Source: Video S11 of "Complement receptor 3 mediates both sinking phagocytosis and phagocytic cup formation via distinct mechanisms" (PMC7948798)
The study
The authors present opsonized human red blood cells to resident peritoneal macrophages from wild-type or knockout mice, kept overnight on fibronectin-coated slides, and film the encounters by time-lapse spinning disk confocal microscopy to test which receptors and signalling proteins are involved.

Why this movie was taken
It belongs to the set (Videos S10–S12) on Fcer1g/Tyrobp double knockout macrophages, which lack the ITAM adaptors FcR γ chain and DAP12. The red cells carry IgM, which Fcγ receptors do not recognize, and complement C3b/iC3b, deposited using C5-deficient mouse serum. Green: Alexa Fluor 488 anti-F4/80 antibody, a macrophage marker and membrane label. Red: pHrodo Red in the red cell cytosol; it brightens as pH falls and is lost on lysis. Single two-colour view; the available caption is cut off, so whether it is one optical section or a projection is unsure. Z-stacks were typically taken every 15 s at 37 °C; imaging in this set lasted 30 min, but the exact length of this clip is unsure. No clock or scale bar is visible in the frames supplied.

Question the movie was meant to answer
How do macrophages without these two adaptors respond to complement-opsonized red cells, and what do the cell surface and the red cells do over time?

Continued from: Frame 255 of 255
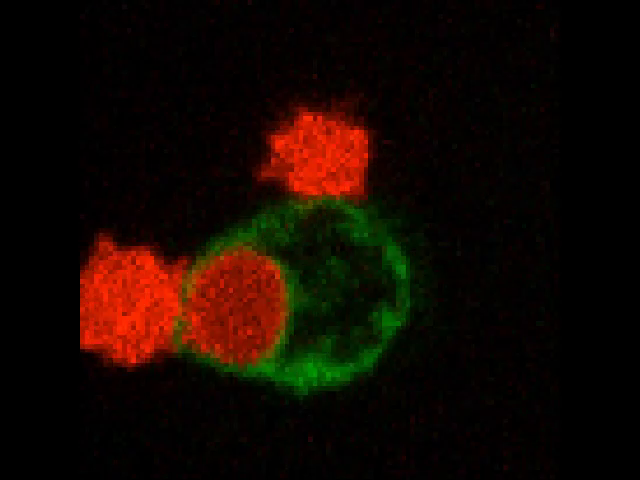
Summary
In this macrophage, a ruffling surface finds complement-coated red cells, and adhesion then leads to engulfment, mostly by sinking. The clip holds 86 distinct time points, each shown for about three frames; at the usual 15 s step it lasts about 21 min. Up to about frame 57, F4/80-rich ruffles and spikes form and collapse without contact. Around frame 72 (6 min), an already extended lobe meets a drifting red cell, and by frame 105 the macrophage holds it in a shallow cup. The bond is probably CR3 on iC3b. Near frame 117 a brief flap folds over one side; by frame 138 the mouth pinches the red cell into two bulbs. From 138 to 210, the inner bulb grows as the outer one shrinks, so contents appear to pass through the neck while one lip leads the other. Actin growth and myosin contraction may drive this, though neither is labelled. By about frame 240, some 14 min after contact, F4/80-labelled membrane borders nearly all of the red cell, and by 255 it is round. Two more red cells come into contact from about frame 225 onward, but neither gains a cup.

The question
This macrophage, without FcR γ chain and DAP12, ruffles, captures a complement-opsonized red cell and engulfs it to apparent completion. Most of the target sinks through a narrow mouth, with a small flap and an uneven lip assisting; no tall collar rises around it. The red cell loses its spikes, becomes waisted and then rounds up, keeping pHrodo throughout. A second macrophage of this genotype (Video S12) and Syk-deficient ones (S8, S9) also take red cells in through a waist, whereas a wild-type one (S3) wraps its target with raised membrane. This agrees with a published account that losing ITAM or Syk signalling favours sinking over cups [PMC8191298].

The movie answers clearly that this cell can respond without either adaptor. The overall answer is partial: one cell gives no rate or efficiency, and membrane fusion is unresolved. The receptor is inferred; CRIg, which binds C3b [PMC8660815], could contribute. Neither lysis nor acidification is evident by the end.

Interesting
1. The mouth squeezes the red cell into an hourglass (frames 138–195). This could mean actomyosin contraction at the rim, or a stiff rim around a soft target. I am confident of the shape, not the force. Imaging actin and myosin II, inhibiting myosin II, and using stiffened red cells would separate these.

2. The engulfed red cell becomes dimmer than loose neighbours (frames 210, 255), although acidification should brighten pHrodo. Bleaching is the leading explanation: dimming starts while the cell is largely outside, the bright neighbours are late arrivals, and in S12 a loose red cell kept in view fades nearly as much as the engulfed one. Mild acidification could be hidden. A pH-insensitive reference dye, an external quencher and longer imaging would test this.

3. Capture occurs at a ruffle formed before contact, whereas later targets touch smoother cortex and gain no cup. Ruffles may favour engulfment, or the first meal may use up membrane or actin. My confidence is low, because this is one cell and the late contacts are brief. Placing red cells on ruffled and smooth cortex, before and after a first meal, would distinguish these.

